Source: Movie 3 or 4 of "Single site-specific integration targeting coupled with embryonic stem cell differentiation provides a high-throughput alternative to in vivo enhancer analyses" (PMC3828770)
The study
The authors put single copies of enhancer reporters into the Hprt locus of HM-1 mouse ES cells, differentiate the cells in culture, and follow the reporter in live cells. The reporter is the fluorescent protein Venus (a YFP) behind the Hsp68 minimal promoter.

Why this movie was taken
It is part of the test with enhancers already known from mouse heart. The cells carry mm75/Hsp68/Venus (Movie 3) or mm77/Hsp68/Venus (Movie 4). Embryoid bodies were formed in hanging drops, plated singly at day 7 and filmed at day 14; one chosen as spontaneously beating is shown. Left: bright field. Right: the same field in fluorescence, shown green, reporting Venus. Other movies show untargeted HM-1 and the enhancer-less control. Frame interval, duration and scale are not given; no clock or scale bar is visible in the frames supplied.

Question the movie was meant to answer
Where, if anywhere, is Venus seen in the embryoid body, and how does it relate to the regions that move?

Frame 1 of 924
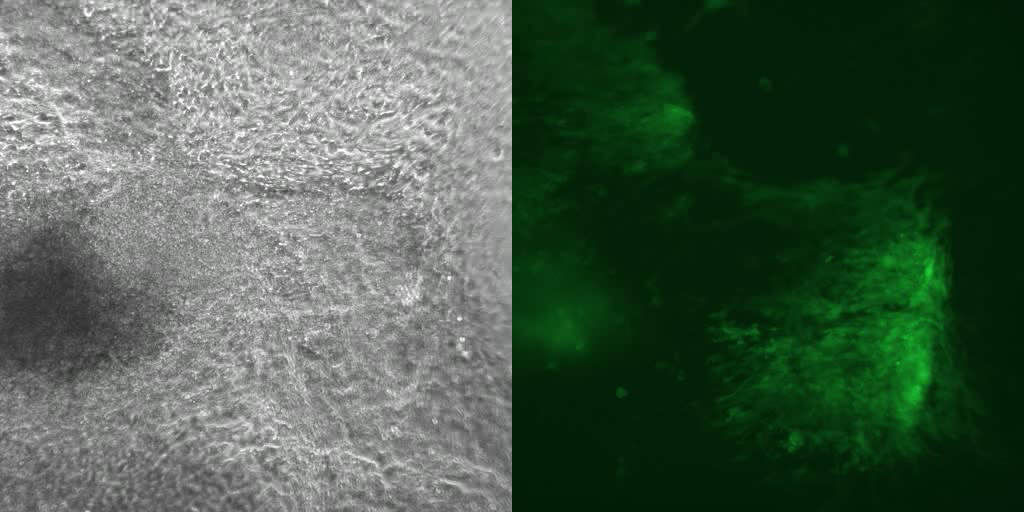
By day 14, this plated embryoid body has become a mixed tissue: a thick, light-blocking core surrounded by a spread outgrowth of many cell layers and textures. Embryoid bodies form derivatives of all three germ layers, and in such cultures some mesoderm becomes cardiomyocytes. These fire spontaneously; calcium entering with each action potential triggers release from internal stores, myofibrils shorten, and gap junctions carry the beat to neighbours.

Each cell carries one enhancer–Hsp68–Venus copy at Hprt, so differences in Venus should mainly reflect which cells have the factors to activate the heart enhancer. Venus is long-lived and accumulates over hours to days, so it marks cell identity, whereas movement marks contraction; the test is whether the two coincide.

Already the enhancer is active in only part of the tissue. Venus fills a large patch of outgrowth away from the core, where streaky signal suggests elongated, aligned cells, and is strongest along its outer margin, perhaps because cells are stacked thicker there or express more. A second, weaker patch lies apart, while much of the intervening tissue is dark despite being full of cells. The blurred glow over the core could be out-of-focus Venus or autofluorescence. A single frame cannot show beating, so cardiomyocyte identity remains a guess.

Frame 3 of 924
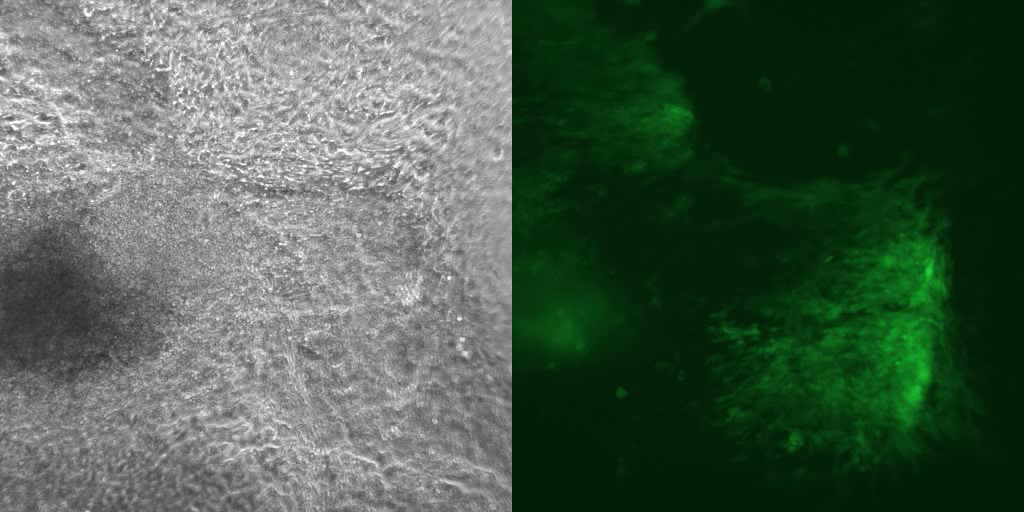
The embryoid body cannot be judged still or beating over this interval, because frames 1 and 3 repeat one captured image. The matching cell outlines, granules and tissue borders therefore say nothing about contraction, and the matching Venus pattern says nothing about how stable the reporter is.

What the pair does give is one reference posture, with the marginal granules, the bright cluster just inside them and the core at fixed distances from each other. If cardiomyocytes are present, this could be the pause between beats, with calcium pumped back into stores and myofibrils relaxed, but one image cannot tell rest from a moment within a contraction. Whether Venus-positive cells are the ones that beat remains open.

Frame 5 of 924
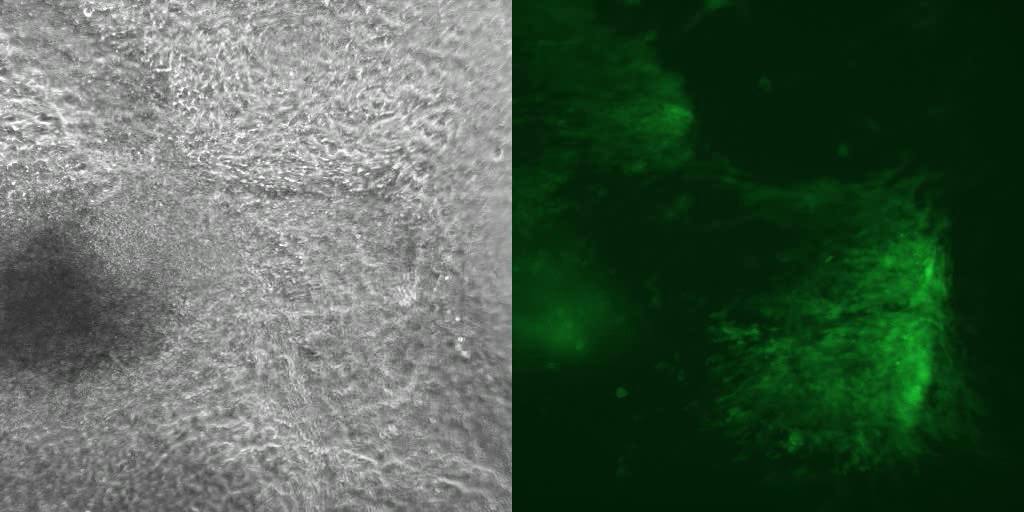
The outgrowth contracts, and the pull converges inside the large Venus patch. The bright cluster inside the outer margin jumps toward the core, the marginal granules follow less than half as far, and tissue from the patch's lower edge and from its border with the tissue above also moves in. Tissue on the core side moves slightly the other way, toward the patch, while the core itself stays still. Movements that meet from several sides mean local shortening, not drift of the whole embryoid body.

Most likely, calcium has just risen in electrically coupled cardiomyocytes and their myofibrils are shortening, with neighbours towed passively. The tissue around the weaker patch also shifts a little, perhaps towed. Relaxation has yet to be seen.

This is the first support for enhancer activity in or near contractile tissue. Venus does not shift in this frame although labelled cells carried by the motion should, so the fluorescence was probably not captured at the same moment as the bright-field view.

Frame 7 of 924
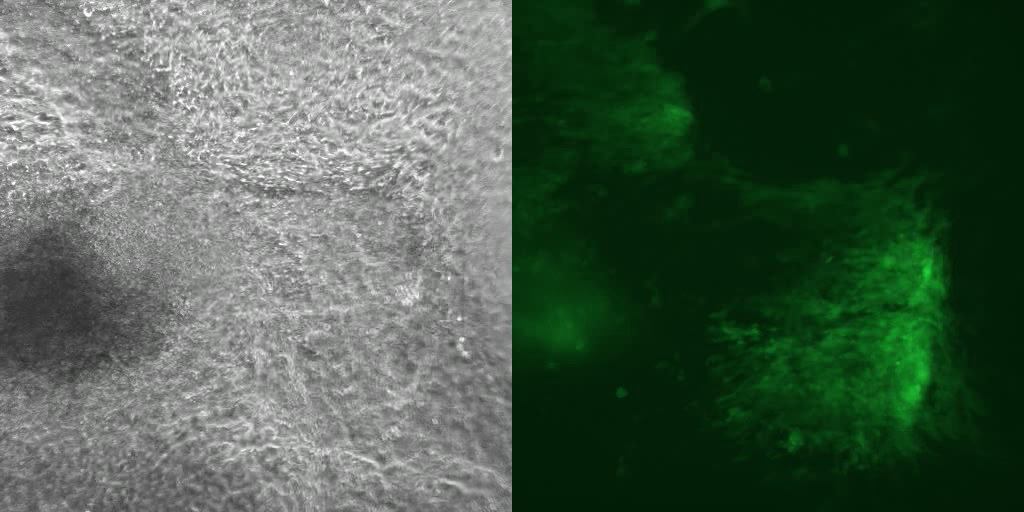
The outgrowth relaxes almost completely. The bright cluster and the marginal granules spring back away from the core to where they lay in frame 1, so the in-and-out movement is a beat and not one-way migration or drift.

In relaxing cardiomyocytes, SERCA pumps calcium back into stores and the sodium–calcium exchanger exports some of it, so crossbridges release and the stretched surroundings recoil. The return is largest at the cluster and smaller at the margin beyond it, as expected if the cells that shortened lie mainly inward of the cluster and the margin was only carried along.

Venus now moves too: the bright strip along the outer edge of the large patch shifts toward the core while the bright-field tissue recoils. The labelled cells therefore take part in the motion, either pulling or being pulled, and the opposite directions suggest that the two channels were recorded at different moments. Overlap alone still cannot show which cells generate force.

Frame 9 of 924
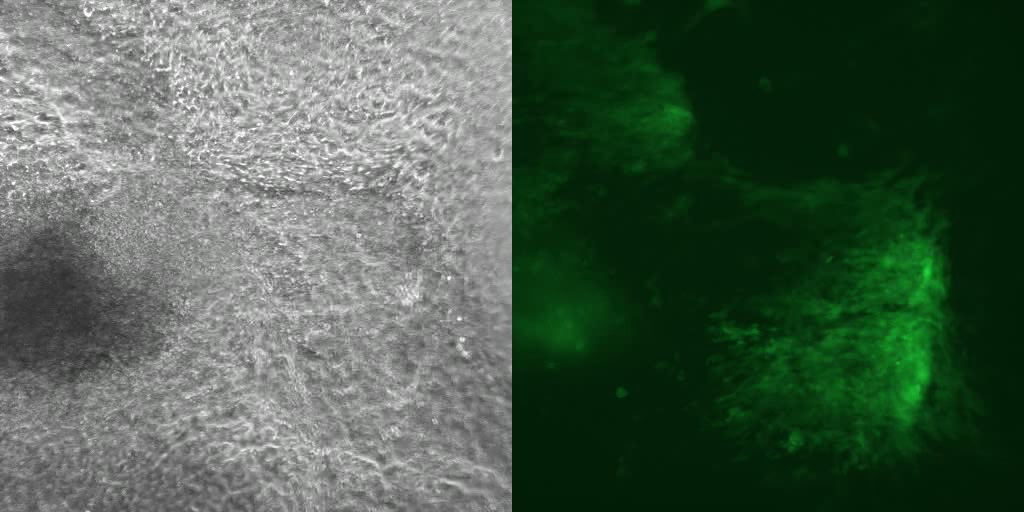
The outgrowth is back at rest after the beat, with the granules, the cluster and the core in the positions they held in frame 1. Frames 7 and 9 repeat one image, so the lack of change between them is not a measured pause and gives no length for the interval between beats.

If cardiomyocytes drive the motion, calcium is probably low again and crossbridges have released, while pacemaker-like cells drift toward the next threshold. The recovery of the same posture after shortening fits an elastic tissue better than steady migration, but only further inward pulls would show a rhythm.

Venus keeps the inward-shifted position it took in frame 7, again in the same repeated image, so it adds nothing new on which cells generate the force.

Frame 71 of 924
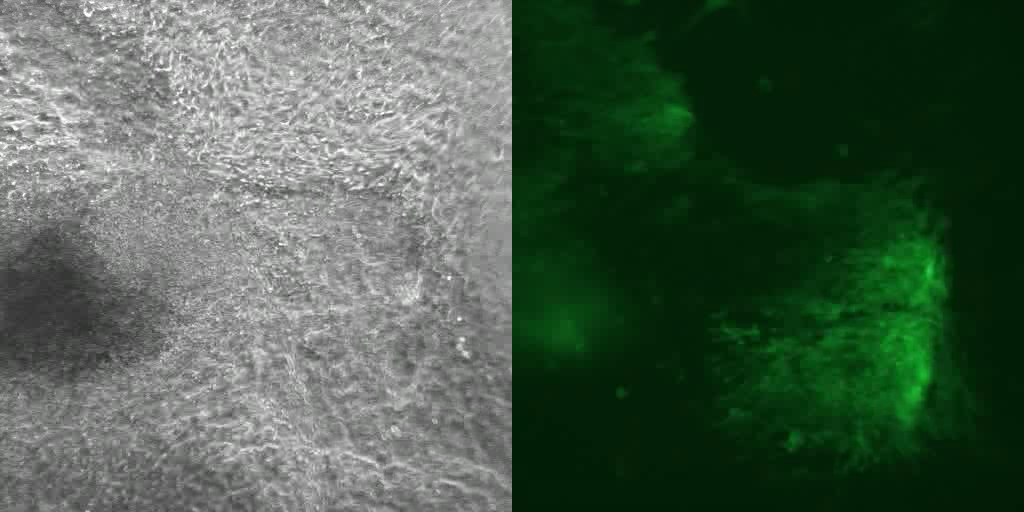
The outgrowth beats steadily: about seven contractions occur between frames 9 and 71, clear for example at frames 13–15, 23, 31–33 and 65, and the tissue is back at rest by frame 71. They recur roughly every eight to nine frames. Because each image is held for about three frames, a beat is sampled only two or three times, so the unequal pulls mostly show which moment of the beat was caught.

The weaker Venus patch contracts too. At frames 39 and 47 its edge pulls strongly away from the large patch while the cluster is still at rest, and around frame 57 tissue on its far side moves the opposite way, so it is shortening within itself and is not merely towed. Pacemaker-like cells have probably excited both groups of cardiomyocytes in turn, and elastic contacts and matrix restore the resting posture.

Venus also rocks to and fro along the outer margin, though out of step with the bright-field view, as expected if the channels were recorded at different times. Both Venus patches therefore lie in or near beating tissue.

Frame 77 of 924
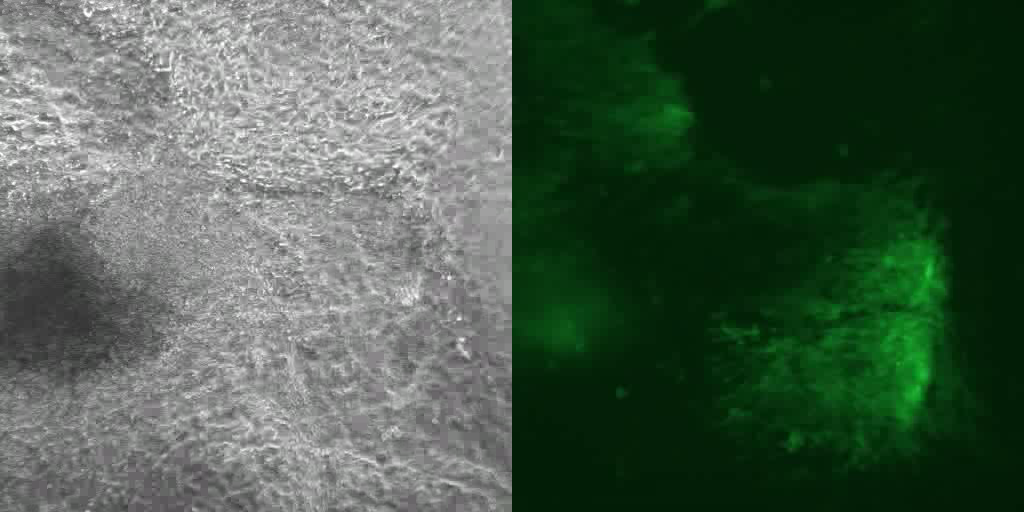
The outgrowth goes through another full contraction and has nearly relaxed by frame 77. At frames 73–75 the cluster inside the outer margin pulls toward the core about as far as in the frame 5 beat, the marginal granules follow less than half as far, and the core stays still; by frame 77 about nine-tenths of the displacement is gone. The weaker patch's edge is displaced in the same images, so both groups are active within this beat.

The size of the pull suggests a sizeable, well-coupled group of cardiomyocytes shortening together, with calcium then cleared and the matrix recoiling. The small remaining displacement is probably the tail of relaxation.

Venus along the outer margin also swings toward the core at frames 73–75 and has largely returned by 77. Labelled cells therefore move with the beat, although their motion does not separate cells that pull from cells that are carried.

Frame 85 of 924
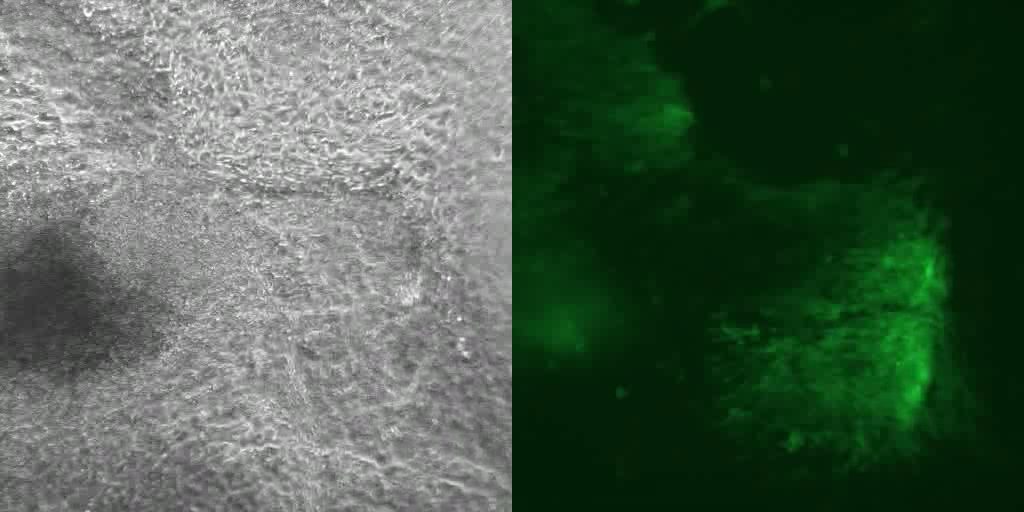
The outgrowth beats once more, and is again almost relaxed by frame 85. The tissue rests at frames 79–81, then at frame 83 the cluster inside the outer margin pulls toward the core and the granules follow about half as far; by frame 85 more than nine-tenths of that shift has reversed. The edge of the weaker patch is displaced in the same image.

This contraction comes about nine frames after the previous one, which fits regular pacing: pacemaker-like cells reach threshold, coupled cardiomyocytes shorten, and calcium is cleared before the next cycle. The tissue settles where it lay before, so the beats leave no detectable lasting displacement.

Venus along the margin also moves toward the core at frame 83 and returns by 85. Labelled cells ride with the beat, but whether they generate the force stays open.

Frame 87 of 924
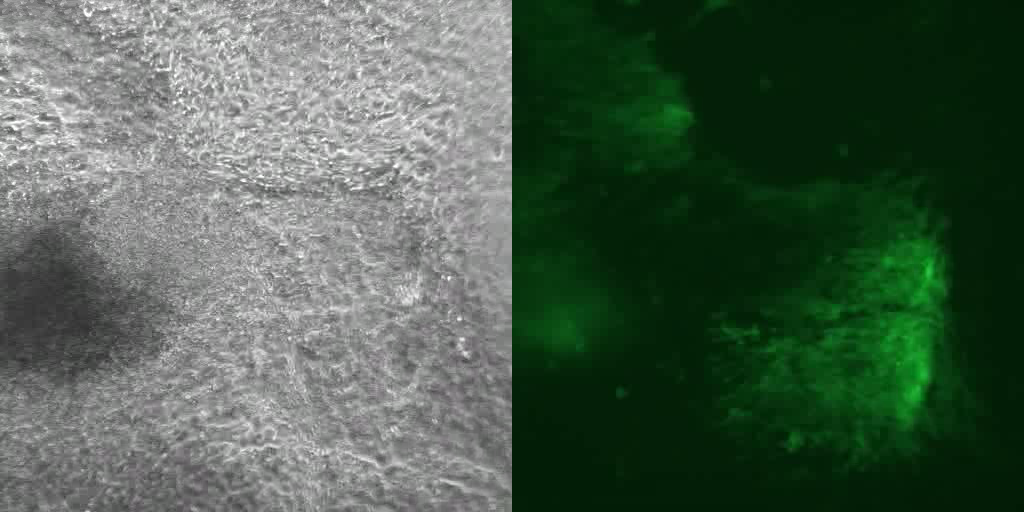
The outgrowth is in late relaxation, but this interval shows no new behaviour because frames 85 and 87 repeat one captured image. The cluster still lies very slightly inward of its resting position, probably the last of the recoil from the beat at frame 83. The stillness between the two frames is therefore neither a pause nor evidence that beating has weakened.

If cardiomyocytes drive the beat, crossbridges are probably still detaching as the last of the calcium is cleared, and pacemaker-like cells are on their way to the next threshold.

Venus also keeps the same position, which says nothing about reporter stability or about which labelled cells contract.

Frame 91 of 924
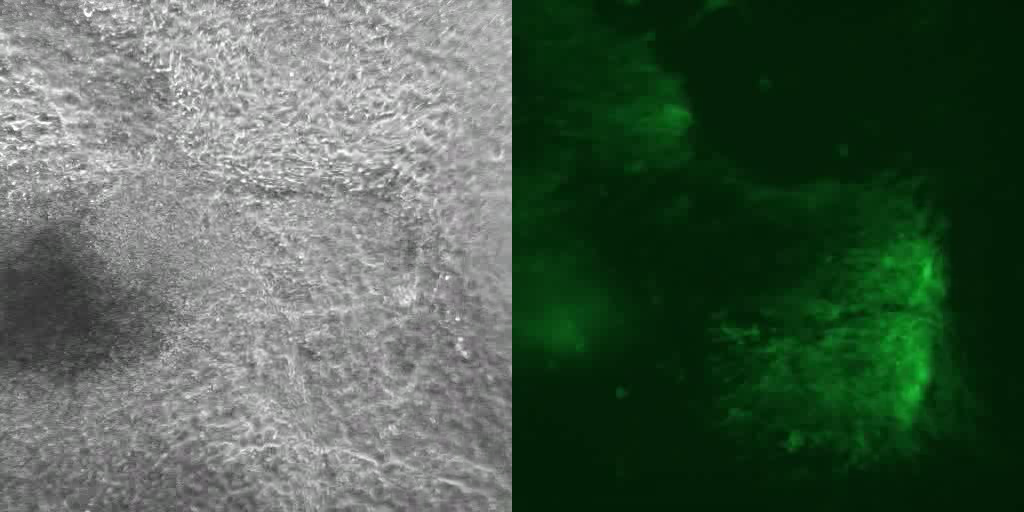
The outgrowth contracts again, on schedule, eight to nine frames after the last beat. It is at rest at frame 89, and by frame 91 the cluster inside the outer margin has pulled nearly as far toward the core as in any beat so far; the marginal granules follow about half as far. Tissue on the core side moves slightly the other way, so the pull again closes on the inside of the large patch, which drift of the whole embryoid body would not do. Relaxation is not yet visible.

At this moment the weaker patch's edge is no longer pulled away from the large patch, and its surroundings shift only toward it. This fits the weaker patch having finished its own shortening earlier in the cycle. Current spreading through gap junctions could link the two, or both may follow one pacemaker.

Venus along the outer margin moves toward the core in the same image. The bright labelled strip thus takes part in the beat, although cells inward of it may do much of the pulling.

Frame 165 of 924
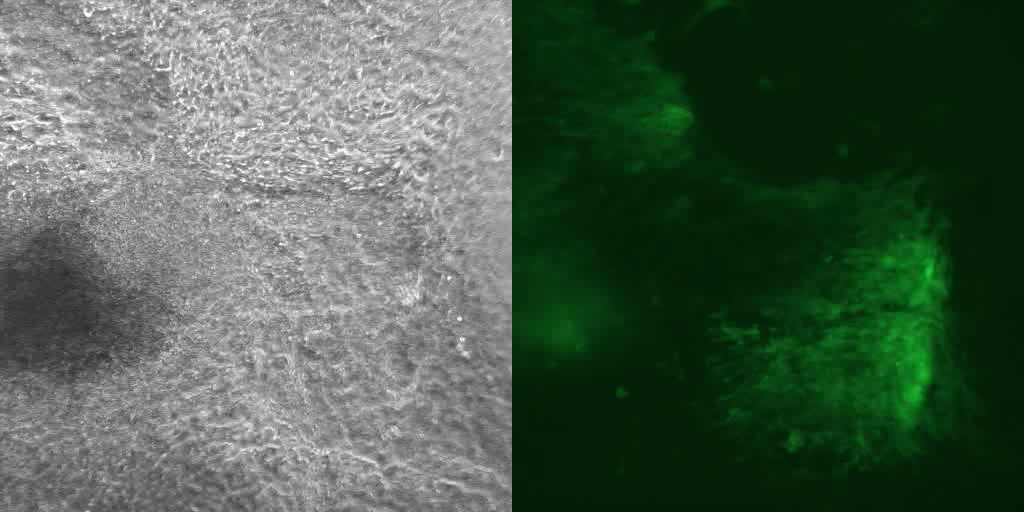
The outgrowth keeps beating at an even pace, with about eight more beats since frame 91, and returns to the same resting shape between them. Around frame 161 the cluster inside the margin jumps toward the core, the marginal granules follow less than half as far, and by frame 163 both are back. The unchanged resting positions argue against migration.

Shortening is concentrated on the inner side of the cluster, which strengthens the idea that the pulling cells lie inward of a towed outer edge. The weaker patch continues its own contractions: at frame 125 its edge pulls away from the large patch while the cluster is at rest. That repeats the offset seen at frames 39 and 47, with the weaker patch moving before the large one.

Venus along the margin swings to and fro throughout, but out of step with the bright-field beat at frame 161. The channels were probably recorded at different times, so the labelled cells clearly move, yet their motion cannot be matched beat for beat with the tissue on the left.

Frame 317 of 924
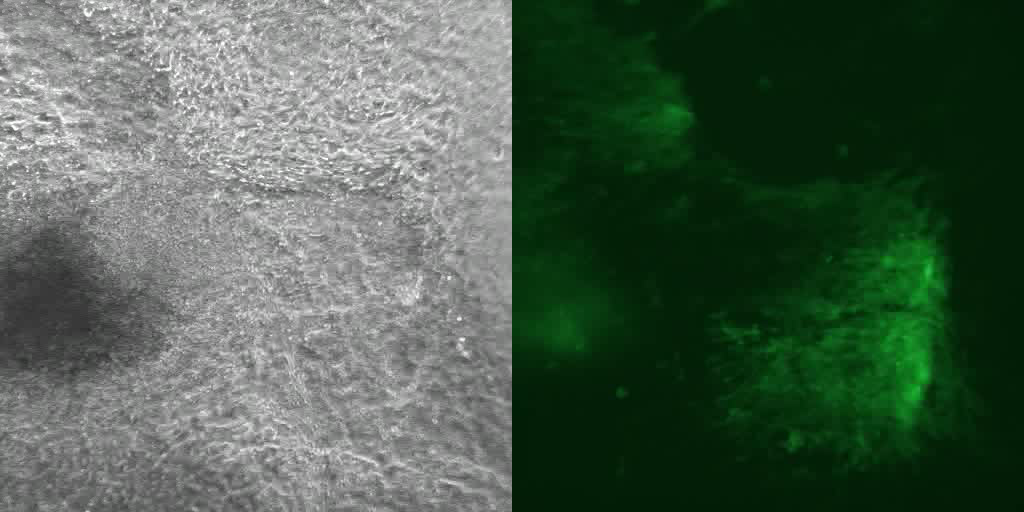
The outgrowth has beaten about 18 more times since frame 165, at the same pace, and still recovers its resting architecture. Cells migrating or a sheet slowly retracting would have changed the spacing of the cluster, the marginal granules and the core; instead cell contacts and matrix probably act as a spring after every contraction.

The beat at frame 311 is clear and catches both groups displaced at once: the cluster pulls toward the core, the granules follow about half as far, and the edge of the weaker patch is displaced away from the large patch. By frame 313 nearly all of it has reversed. Both groups shorten at the same rate, which fits electrical coupling or a shared pacemaker better than two independent ones.

The Venus pattern is unchanged apart from its rocking with the beat and a very slight fading, which is probably bleaching. That is what a stable protein marking the cells should do, whereas calcium and force change within each beat.

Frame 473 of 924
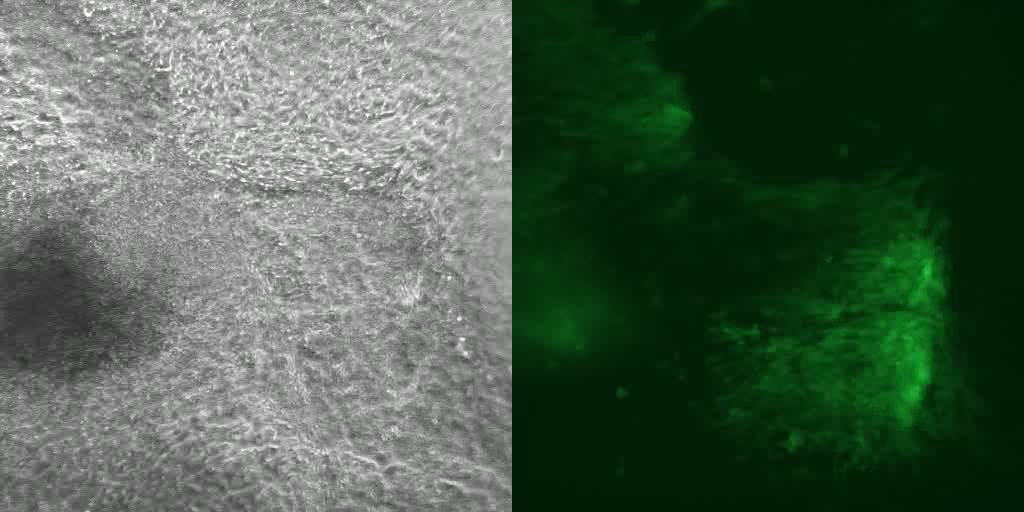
The outgrowth adds about 18 beats and still recovers its resting shape after each one. At frame 467 the cluster inside the margin pulls toward the core about as far as in any beat, while the marginal granules follow less than half as far. By frame 469 almost all of this has reversed, and at frame 473 the cluster lies where it lay at frame 317.

The gradient is the same as in the frame 161 beat, which favours a stable group of coupled cardiomyocytes pulling inward of a towed outer edge. The weaker patch also keeps contracting, for example at frame 441 when its edge pulls away from the large patch ahead of the cluster. The steady pace and full return fit working calcium clearance, crossbridge release and elastic recoil, with neither lasting shortening nor migration evident.

Venus along the margin keeps rocking by a similar amount. Enhancer activity is thus found in tissue that moves with each beat, though motion alone cannot say which labelled cells generate force.

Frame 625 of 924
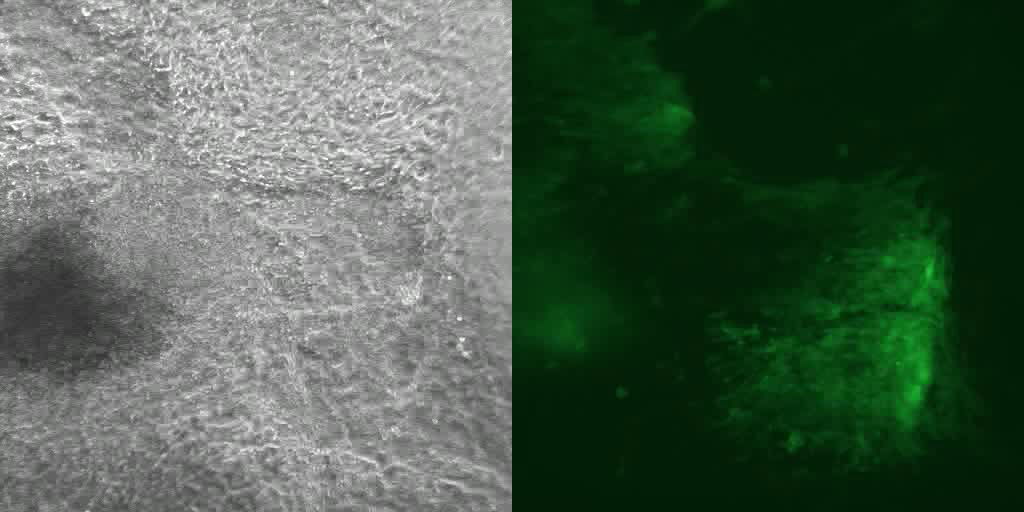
The outgrowth is still beating at its established pace, with about 18 beats since frame 473, and still recovers its resting length. At frames 619–621 the cluster inside the margin pulls toward the core and the marginal granules follow less than half as far; by frame 623 both are back, and at frame 625 they lie almost where they did at frame 473. The core does not move, and there is no sign of lasting contracture.

At frame 619 the tissue around the weaker patch is only carried toward the large patch, its own outward pull already over. At other moments, such as frame 585, its edge pulls the opposite way. This order recurs, so excitation probably reaches the weaker patch first, whether it holds the pacemaker or lies closer to it.

If cardiomyocytes drive this, their excitation, calcium clearance and elastic recoil still work. Venus along the margin moves toward the core during the same pull, so labelled cells again ride with the beat; which of them pull stays open.

